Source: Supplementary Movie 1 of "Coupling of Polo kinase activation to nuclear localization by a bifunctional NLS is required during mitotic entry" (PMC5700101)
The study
The authors express GFP-tagged versions of the cell-division kinase Polo, either wild-type or carrying point mutations, in fly embryos and cultured fly cells. They film where each version goes during the cell cycle and ask how Polo's activity and its location in the cell are regulated.

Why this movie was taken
It is the wild-type reference for the mutant embryos. It shows one living early Drosophila embryo at the syncytial stage, when nuclei divide rapidly in a shared cytoplasm, expressing wild-type Polo fused at its C-terminus to GFP from a transgene. Single panel, greyscale; brightness reports Polo-GFP, and there is no separate marker for DNA, membranes or spindles. Spinning-disk confocal; 19 sections of 1 µm were collected per time point (whether this movie is a projection of them is not stated). One frame every 30 s, clock in min:s from 00:00 to 21:30. Scale bar 10 µm.

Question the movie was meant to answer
Where is wild-type Polo in the syncytial embryo, and does its distribution change as the nuclei go through division cycles?

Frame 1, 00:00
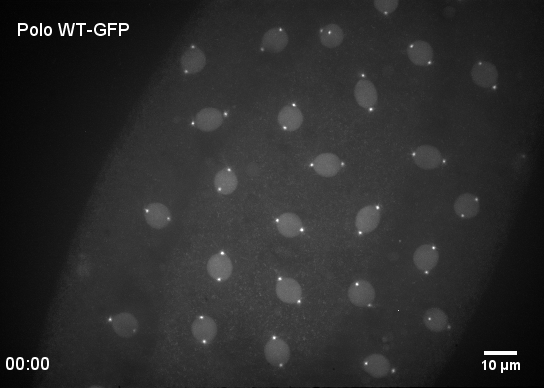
This fly embryo is a syncytium: its nuclei share one cytoplasm and, in other work, alternate rapidly between S phase and mitosis with almost no gap phases, driven by maternally supplied Cdk1-cyclin and kinases such as Polo. Each nucleus has a pair of centrosomes that will organise its spindle, and the envelope stays partly intact around the spindle early in mitosis. Polo is known to promote centrosome maturation, kinetochore attachment and mitotic exit, docking at its targets through its Polo-box domain. The movie asks where the wild-type kinase goes as these nuclei cycle.

At this moment the nuclei are probably in late interphase or prophase, preparing for division. Most have two bright Polo-GFP dots at roughly opposite sides, which by position are centrosomes that have already separated, and some nuclei are drawn out along that axis, probably by microtubule forces. Polo also fills each nucleus evenly above the cytoplasmic level, with a sharp edge, so the envelope still acts as a barrier and the kinase has been concentrated inside, probably by import. No discrete kinetochore-like spots stand out within the nuclei yet. The nuclei look closely matched in stage, and their wide spacing, about 20 µm, suggests one of the earlier cortical cycles, perhaps cycle 10.

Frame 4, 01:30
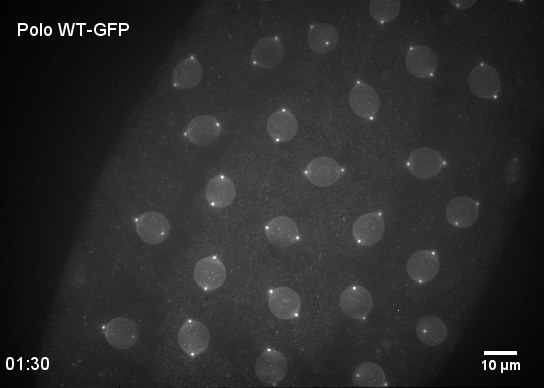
The nuclei are moving together through prophase toward spindle assembly, and Polo is shifting from a free nuclear pool to specific docking sites. Over these 90 s they swell from about 8 to 10 µm across and their pointed ends round out, while the even Polo-GFP inside thins: by 01:00 its excess over the cytoplasm has dropped by about 30%. Their volume grows by about 70% in that first minute, so dilution alone more than accounts for the loss, and the nuclei are probably still importing Polo. A leak is not needed to explain it, and the still-sharp nuclear edge shows that full breakdown has not occurred.

Discrete Polo spots, barely detectable at 01:00, are faint but distinct in many nuclei by 01:30. They are probably kinetochores or centromeres, where primed docking sites would capture the Polo-box domain, though no DNA marker confirms this. A thin Polo rim also appears at 01:30, strongest near some centrosomes, suggesting binding at the envelope. In human cells and worms, Polo-like kinases at nuclear pores promote pore disassembly, so a similar role is possible here. The centrosomes keep their Polo and stay at opposite sides, ready to become spindle poles.

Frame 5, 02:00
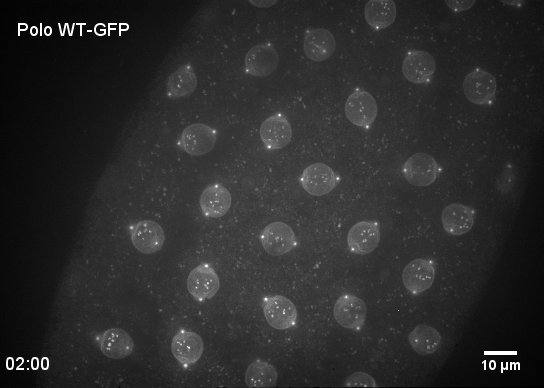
Polo now loads onto the chromosomes in a burst, as the nuclei pass from late prophase toward prometaphase. Within 30 s the faint spots in nearly every nucleus become bright and compact. Roughly six to ten can be counted per nucleus, some as close doublets, which fits the fly's eight chromosomes with paired sister kinetochores and strengthens the earlier identification. Such a fast, synchronous rise suggests that Cdk1 and other mitotic kinases are creating phosphorylated docking sites for the Polo-box domain. The kinetochores are still scattered, so the chromosomes have not aligned.

The Polo rim also sharpens, with folds and dents near several centrosomes, probably where growing spindle microtubules push or pull on the envelope. The nuclear outline persists, so the envelope has not dispersed, though it may already be leaky at the poles. Many small Polo puncta brighten in the cytoplasm at the same time; they could be annulate lamellae, membranes carrying the same pore proteins as the envelope, but no marker here tests that.

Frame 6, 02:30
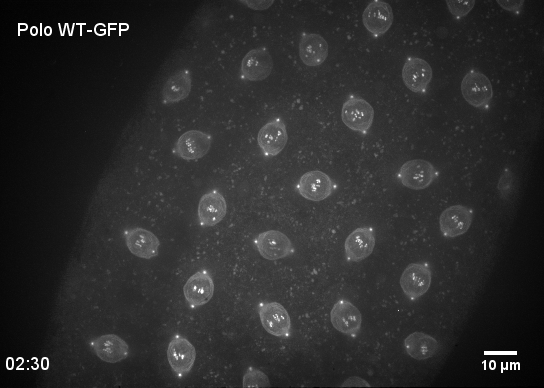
The nuclei have entered prometaphase: spindle microtubules have probably reached the chromosomes and are drawing them toward the equator. In 30 s the Polo-bearing kinetochores, scattered at 02:00, converge into a loose central band roughly across the pole-to-pole axis. They also brighten, and many resolve into short pairs or bars along that axis, as expected if sister kinetochores are attaching to opposite poles, although stretch cannot be measured here. Congression is incomplete: one nucleus still has a bright kinetochore near a pole.

Each nucleus narrows from about 10 to 9 µm and tapers into a lemon shape at its centrosomes, while the poles stay about 11 µm apart. The envelope is thus remodelling around a spindle rather than dispersing. Polo at the rim now appears as two or more nested lines in several nuclei. Electron microscopy of fly embryos shows extra membrane layers around mitotic spindles, so Polo may label these, but folds in the envelope could look similar.

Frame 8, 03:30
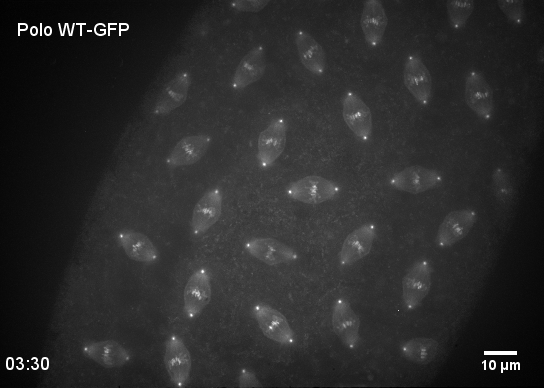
The embryo has built bipolar spindles and brought its chromosomes to, or close to, metaphase. The poles move from about 11 to 14 µm apart while each nuclear region narrows into a spindle shape, probably as microtubules grow and motors push the poles outward. Polo-bearing kinetochores now form a compact plate across each spindle, many as short streaks along its axis, so sister kinetochores are probably under opposing pull. No separation is visible yet.

Polo also redistributes. Kinetochores lose brightness, as human Plk1 does when microtubules attach, while a faint haze fills the spindle and strengthens toward the poles, suggesting microtubule association. Centrosomes stay bright, so bleaching alone is unlikely.

The nested rims fade to one thin outline, and the cytoplasmic puncta almost vanish over the same minute. That parallel loss supports annulate lamellae sharing pore proteins with the envelope, with Polo probably released as pores come apart. The remaining outline fits a persisting spindle envelope.

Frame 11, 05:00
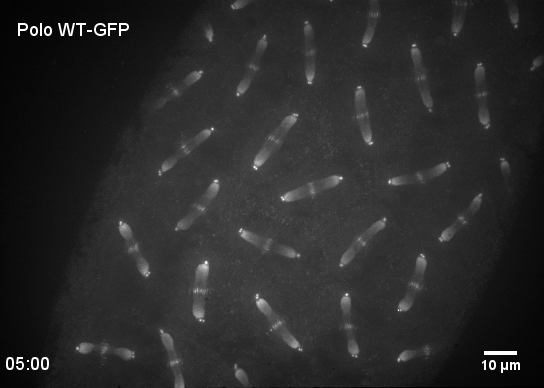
The embryo separates its chromosomes almost synchronously and reaches late anaphase or telophase. By 04:00 the metaphase plates loosen into fainter, spread Polo spots, as expected once cohesin is cut. By 04:30 the centre is empty and only a few weak spots lie near poles, so kinetochores are both moving poleward and losing Polo, probably as falling Cdk1 activity lets its docking sites be dephosphorylated. Spindle elongation follows: the poles part from about 14 to 18-19 µm, mostly after 04:00, while the spindle thins.

By 05:00 Polo appears in a new midzone band made of short streaks, probably bundles of overlapping antiparallel microtubules. In cultured fly cells, Polo needs the microtubule bundler Feo, the fly PRC1, and the kinesin Klp3A to reach this site (PMC1894651). Polo also brightens in both halves of the spindle, either on microtubules or in reforming nuclei.

Many poles now show two dots, starting at 04:30, so centrioles have probably disengaged, giving each daughter nucleus two centrosomes.

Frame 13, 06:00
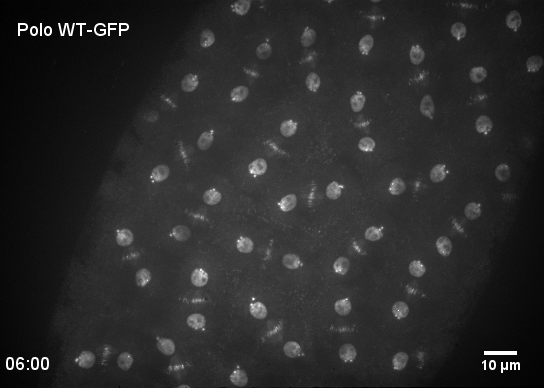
The embryo completes telophase: each spindle region resolves into two daughter nuclei that concentrate Polo again. By 05:30 the pole-facing ends are teardrop-shaped, Polo-filled compartments joined by faint stalks; by 06:00 they are sharp-edged and rounded, about 5 µm across, and the stalks are nearly gone. This points to resealed envelopes and probably renewed nuclear import. It also suggests that part of the 05:00 haze was Polo entering forming nuclei.

The midzone Polo brightens sharply at 05:30 while its row of streaks extends sideways, from about 7 to 8-9 µm, far wider than the stalk. By 06:00 it is a fainter row detached from both nuclei. The core probably marks a midbody-like microtubule remnant, although these nuclei divide without cytokinesis; the outer streaks may be overlaps between microtubules of the two opposing asters.

Elongation has stopped, with poles still about 18 µm apart. Many nuclei keep two centrosomes on their outer side. Inside, Polo becomes mottled, with bright patches toward the centrosomes, perhaps centromeres held there in the Rabl arrangement inherited from anaphase; no DNA marker tests this.

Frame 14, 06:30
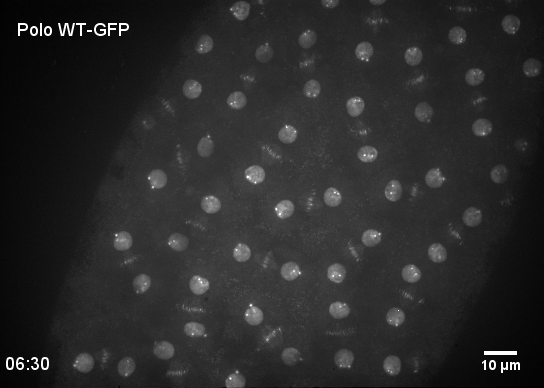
The daughter nuclei settle into interphase of the next cycle: they round up, grow from about 5.2 to 5.7 µm across, and keep Polo concentrated inside sharp edges, as resealed, importing nuclei should. Polo's mottled pattern smooths out, and the darker gaps at 06:00 mostly disappear. Probably the chromatin is decondensing and no longer excludes the kinase, while residual binding sites are lost. That weakens my earlier suggestion that the patches were centromeres held in the Rabl arrangement; uneven chromatin packing explains them at least as well.

Centrosomes stand out more clearly against the evener nuclei, and paired dots have moved apart at many nuclei, from about 1.5 µm to 2-3 µm. This is probably early centrosome separation, driven by microtubule motors along the envelope.

The midzone remnants fade in place between sister nuclei. They still form a row of short parallel streaks, which does not widen further, so Polo is probably leaving the microtubule overlaps, or the overlaps are disassembling, rather than the bundles spreading apart.

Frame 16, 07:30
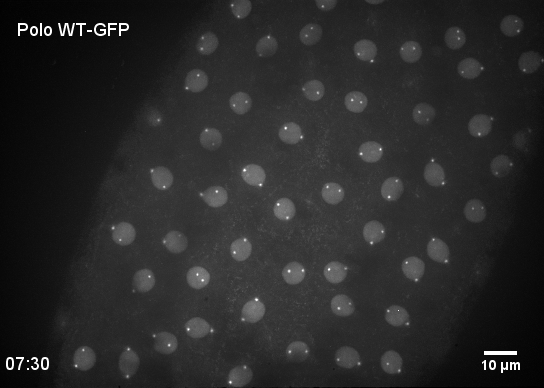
The daughter nuclei advance through interphase, probably replicating DNA, while preparing the next spindle axis. Paired Polo-bearing centrosomes, about 2-3 µm apart at 06:30, now sit roughly 4-7 µm apart, at or near opposite sides of many nuclei; others still have them on one face. In other work on fly embryos, dynein and actin contribute to this separation. Several nuclei are drawn out or pointed toward a centrosome, so the centrosomes are probably physically coupled to the envelope and pulling on it.

The nuclei swell from about 5.7 to 7 µm, nearly doubling in volume, as import and chromatin decondensation would allow. Their Polo becomes uniform by 07:00 and then somewhat dimmer, which dilution could explain without export. No kinetochore-like spots remain, whereas the centrosomes stay bright, so Polo keeps its centrosomal docking through interphase.

The midzone streaks fade at 07:00 and are essentially gone by 07:30, suggesting that the last spindle's microtubule bundles have disassembled or released Polo.

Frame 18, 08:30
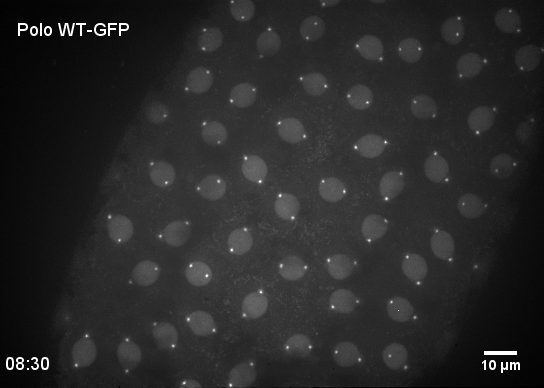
The daughter nuclei finish setting up their next spindle axis and return to roughly the state that opened the movie, late interphase or early prophase. The lagging centrosome pairs catch up: one pair still overlying a single nuclear face moves steadily from about 2.4 to nearly 6 µm apart, while pairs already well separated reach about 8 µm. Most nuclei now carry Polo-bearing centrosomes at nearly opposite sides, many pointed or lemon-shaped along that axis, as expected if microtubule forces pull on the envelope.

The nuclei swell further, from about 6.8 to 8 µm, and their even Polo dims. That is roughly a 60% volume gain, while Polo's excess over the cytoplasm falls by only about a quarter, so dilution can explain the dimming and import probably continues. Edges stay sharp, with no Polo rim or kinetochore spots, so mitotic docking has not visibly begun.

A speckled Polo texture between nuclei becomes slightly clearer. Its identity is open: annulate lamellae are possible, but in other work their number falls as these interphases progress (PMC4967450). The repeat after about 8.5 min fits an early cortical cycle.

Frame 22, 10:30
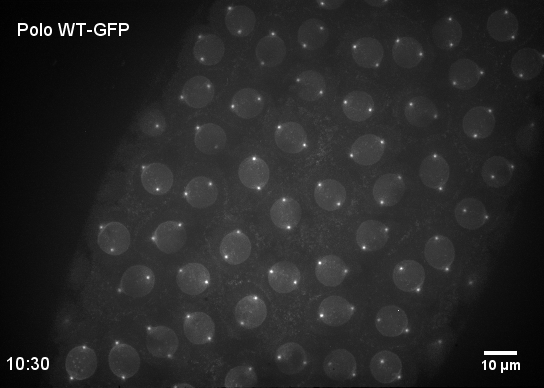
The embryo enters its second filmed mitosis, and Polo repeats its earlier sequence: thinning of the nuclear pool, then docking on chromosomes and the envelope. From 09:00 the nuclei swell from about 8.4 to 9.9 µm and round out their lemon shapes, while their diffuse Polo falls from about 1.65 to 1.45 times the cytoplasmic level by 10:00. The volume gain of roughly 60% could explain this dimming without a leak, although a leakier envelope cannot be excluded.

Faint Polo spots, probably kinetochores, are barely above the background in a few nuclei at 10:00 and clearer at 10:30, when a thin rim also appears. The same order as in the first cycle suggests a programmed response, probably to rising Cdk1 activity creating docking sites. The spots are stronger in nuclei toward one end of the embryo's long axis, so docking probably starts there slightly earlier.

Centrosomes keep their Polo throughout and stay roughly opposite. The matching stage at 01:30 gives a cycle of about 9 min.

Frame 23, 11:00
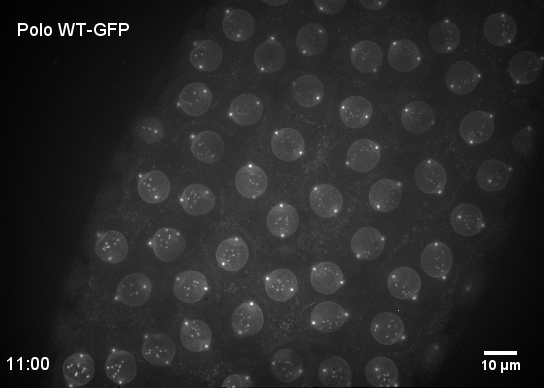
The embryo's nuclei now load Polo onto their chromosomes in the burst seen at 02:00, so kinetochore docking repeats in the second mitosis. In 30 s the faint spots become discrete in nearly every nucleus, about six to twelve each, some paired. They are brightest in nuclei toward one end of the embryo's long axis and weaken steadily away from it, with no trend across the embryo's width. That gradient probably reflects a slight mitotic lag along the axis; in other work, mitotic wavefronts travel across fly embryos (PMC3813724). The same tilt was present at 02:00, so the earlier burst was also not perfectly synchronous.

The kinetochores are scattered, without a plate, so congression has not begun. In several nuclei they gather in the half nearer the centrosomes, as a Rabl arrangement would predict; this restores some support for that idea, although the patches at 06:00 remain ambiguous.

Nuclear swelling nearly stops, at about 10 µm. The Polo rim is more continuous, with curved lines beside some centrosomes, probably where microtubules indent the envelope, which still outlines each nucleus.

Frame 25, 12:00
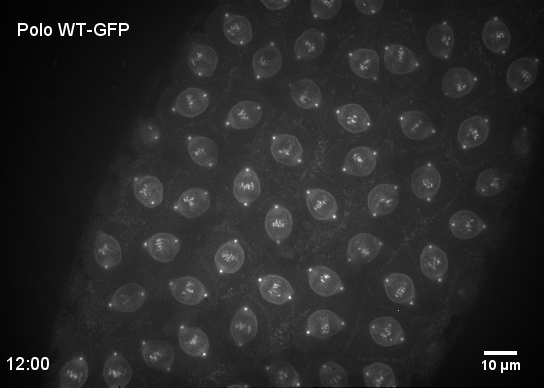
The embryo's chromosomes pass through prometaphase and approach metaphase, probably as spindle microtubules capture their kinetochores and draw them to the equator. Polo loading peaks around 11:30, when almost every nucleus has bright kinetochores, many already converging. By 12:00 most form a band across the spindle and appear as dimmer, longer streaks along its axis. That fits sister kinetochores under opposing pull, with Polo leaving as attachments form, although stretch and altered focus could also reduce brightness. A few plates remain ragged or off-centre, so alignment is unfinished.

The brightness gradient along the embryo at 11:00 disappears within 30 s, supporting a slight mitotic lag more than focus.

The nuclei stay round at 11:30, then become lemon-shaped, narrowing from about 9.2 to 8.4 µm while the poles move from about 9 to 10 µm apart. Kinetochore movement thus begins before most of the envelope reshapes. Polo still marks the rim, doubled in places, so envelope membrane probably persists around each spindle. The bright cytoplasmic puncta of the first mitosis hardly return: they stay less than half as dense as at 02:30, so that Polo pool repeats only weakly.

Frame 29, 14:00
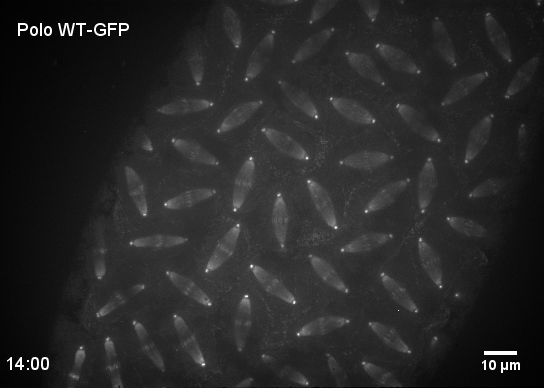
The embryo's second mitosis passes from metaphase into late anaphase, and Polo again moves from kinetochores to the spindle midzone. Plates tighten until 13:00 while the Polo rim fades and a haze fills the spindle, densest at the poles. By 13:30 nearly every plate has broken up into weak spots scattered along the spindle, as expected if sister chromatids are separating and kinetochores are shedding Polo as Cdk1 activity falls. By 14:00 these spots are largely gone and a midzone band of short streaks, double in some spindles, has appeared, probably Polo on overlapping microtubules.

The poles creep from about 10 to 13 µm apart by 13:30, then reach 15-16 µm in the next 30 s. Elongation is therefore shared about equally between spindle assembly and anaphase, but it is fastest after plate break-up, consistent with midzone sliding or pulling on the poles. Some poles look elongated or double, probably centriole disengagement.

Granular cytoplasmic patches persist as the rim fades. They were present before the rim formed and hardly change with it, so they are probably a different structure from the bright puncta that came and went with the rim in the first mitosis.

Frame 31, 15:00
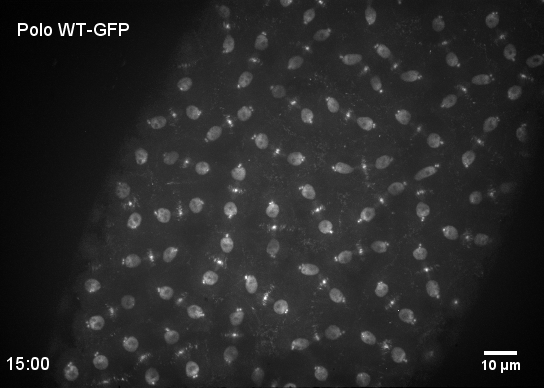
The embryo completes its second filmed division, and sister nuclei reform and concentrate Polo again. By 14:30 each spindle has become two Polo-filled, teardrop-shaped compartments joined by a stalk; by 15:00 these are separate, sharp-edged nuclei about 4.4 µm across, pointing to resealed envelopes and renewed import. Dark patches inside probably mark compact chromatin excluding Polo. The poles stay about 16 µm apart, so elongation had nearly ended by 14:00.

Midzone Polo brightens into bands, often paired, then condenses into one bright core between sisters, suggesting that microtubule overlaps are being bundled. Fainter streaks spread sideways, in places across about 10 µm, far wider than the stalk, as at 05:30-06:00. These may be overlaps between opposing asters outside the spindle envelope.

Most nuclei now carry two outer centrosomes, so centriole disengagement is widespread. Matching 06:00 confirms a roughly 9 min cycle.

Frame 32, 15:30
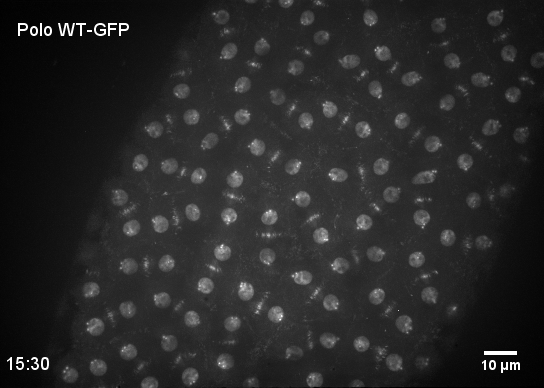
The daughter nuclei move from telophase into interphase, rounding up and swelling from about 4.4 to 5 µm across as the pull of the finished spindle presumably relaxes and import continues. Most lose their teardrop or oval shape. Polo stays concentrated inside with patchy bright areas and darker gaps, so chromatin is probably still partly condensed.

The paired centrosomes, which mostly projected beyond the outer nuclear ends at 15:00, now lie against or over the nuclear surface, many 1-2 µm apart. Sister nuclei keep their distance, but the poles draw in from about 15.6 to 14.6 µm, so the centrosomes probably move toward their nuclei while the nuclei also swell. That contact would let motors on the envelope begin separating them.

The bright midzone core dims and resolves into a row of short parallel streaks between sisters, often 7-10 µm across including the outer streaks already present at 15:00. The row does not spread further, so Polo is probably leaving the core as its microtubule overlaps disassemble or release it.

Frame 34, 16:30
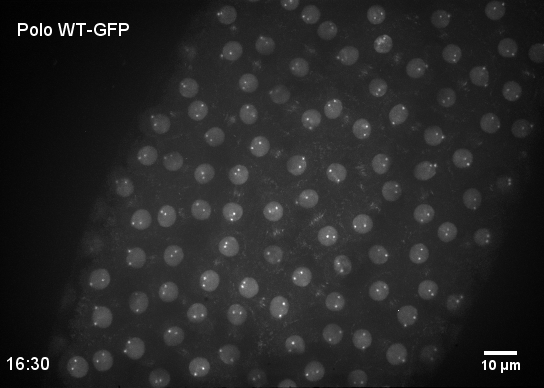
The daughter nuclei settle into interphase as chromatin probably decondenses and stops excluding Polo. Their mottled Polo-GFP softens by 16:00 and is nearly even by 16:30, though a couple of nuclei stay patchy, perhaps because they exit mitosis late. The nuclei grow from about 5 to 6 µm across, roughly a 70% volume gain, and their Polo dims modestly, as dilution would predict. The edges stay sharp, and no kinetochore-like spots remain inside.

Polo-bearing centrosomes now stand out as two crisp dots on nearly every nucleus. Pairs mostly 1-2 µm apart at 15:30 now range from about 1 to 5 µm, so separation along the envelope is under way but uneven.

The midzone streaks fade to scattered remnants, as the last spindle's microtubule bundles probably disassemble or release Polo. Centrosomes were 4-7 µm apart at the comparable 07:30 stage, so this interphase may be running slower; in other work, these cycles lengthen progressively.

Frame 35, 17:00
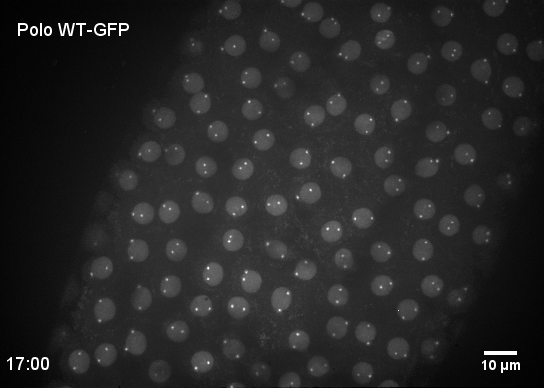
The daughter nuclei build their next spindle axis, as centrosome pairs now separate rapidly across the nuclear surface. In 30 s, many pairs about 2 µm apart reach 3-4 µm, and pairs near 4 µm reach 5-6 µm. A few barely move, going from about 1.2 to 1.5 µm, so each pair seems to start on its own schedule, unlike the closely synchronised mitotic steps. Dynein on the envelope and microtubules pushing between asters could both drive this. At least one nucleus with well-separated centrosomes has become oval along their axis, suggesting that they pull on it.

The nuclei grow from about 6 to 6.4 µm and their Polo dims slightly, as dilution would predict. The patchy nuclei are now nearly even, so they were probably only late.

Midzone streaks have almost gone, a stage reached at 07:30, about 9.5 min earlier. With the lagging centrosomes, this modestly supports a slower interphase.

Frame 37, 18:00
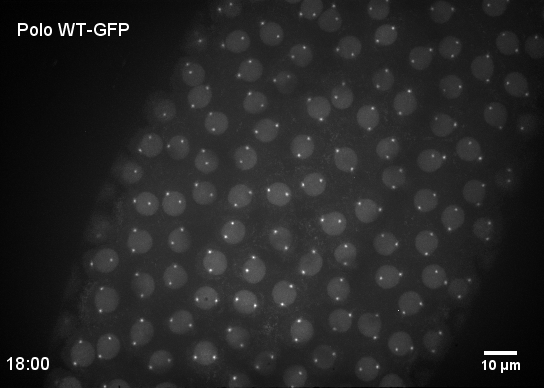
The daughter nuclei have nearly finished spreading their centrosomes, and the laggards have caught up. A Polo-marked pair only about 1.5 µm apart at 17:00 reaches 2.7 µm and then 4.5 µm in one minute, while a pair already near 6 µm hardly moves. Most pairs therefore converge on about 4-6 µm. Their start is staggered, but separation probably slows as centrosomes approach opposite sides of the nucleus, where forces along the envelope would balance.

The nuclei grow from about 6.5 to 7.3 µm across, a volume gain of roughly 40%, and their even Polo dims, as dilution would predict. Centrosomes stay bright, so that Polo pool is retained. The nucleus that was oval at 17:00 has rounded up although its centrosomes remain apart, so my inference of sustained pulling there is weakened.

Edges stay sharp, with no Polo rim or kinetochore spots, so mitotic docking has not visibly begun. The state resembles 07:30-08:30, about 10 min earlier, which still favours a modestly longer interphase.

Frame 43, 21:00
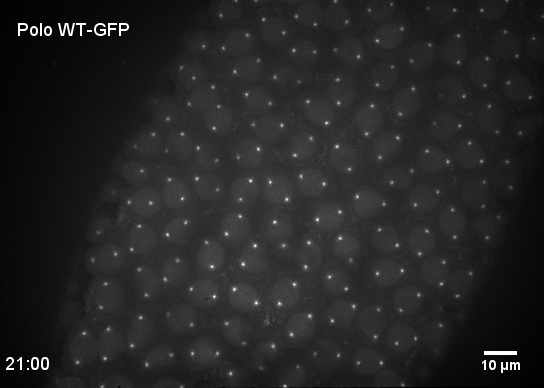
The nuclei move from late interphase into probable prophase, and their concentrated Polo pool thins before clear mitotic docking. From 18:00 to 21:00 they swell steadily from about 7.2 to 8.5 µm across, while nuclear Polo falls from about 1.8 to 1.4 times the cytoplasmic level. The volume gain of roughly 60% could account for most of the dimming, with reduced import, a leakier envelope or some bleaching also possible. Centrosomes instead brighten by about a quarter, so they recruit Polo while the nuclear pool thins.

Centrosome pairs continue apart, from a median of about 5.7 to 7.3 µm, somewhat faster in the first half of the interval. Some spindle axes turn as they separate, and many nuclei become oval along them, so microtubule forces probably still act on the envelope.

No distinct kinetochore spots or Polo rim is visible at 21:00, only faint graininess in some nuclei. The previous cycle had both by 10:30, so this cycle is already running more than 10.5 min. This strengthens the case for a longer interphase, which in other work reflects slower Cdk1 activation as S phase lengthens.

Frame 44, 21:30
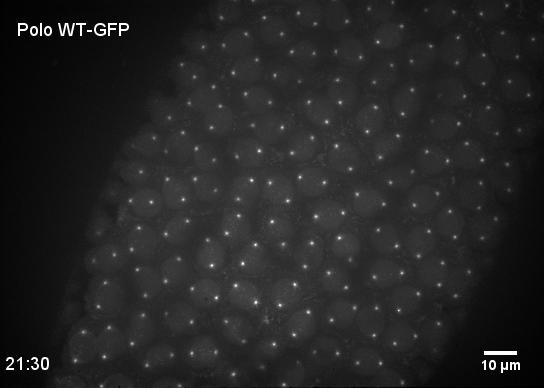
The nuclei advance slowly through late prophase, with Polo's chromosomal docking probably just starting as the movie ends. The fine grain seen at 21:00 becomes tiny, weak Polo spots in some nuclei, most visibly in a few near the middle of the field. They resemble the tentative spots at 10:00 and could be early kinetochore binding, but they are close to the noise and no burst follows here. No clear Polo rim appears, and the edges remain discernible, so the envelopes have not dispersed.

Nuclear size hardly changes, at about 8.5 µm, and diffuse Polo stays about a third above the cytoplasmic level. Centrosome pairs gain only about 0.2 µm on average, some moving 0.5 µm or more and others not at all, so separation is slowing as the spindle axes approach their final length. They keep their Polo. Cytoplasmic granules become slightly clearer, although their identity remains untested.

If this matches 10:00-10:30, the cycle has lengthened from about 9 to 11-11.5 min. Polo's centrosomal pool thus persists into a third mitotic entry, while its nuclear pool again thins before strong docking.

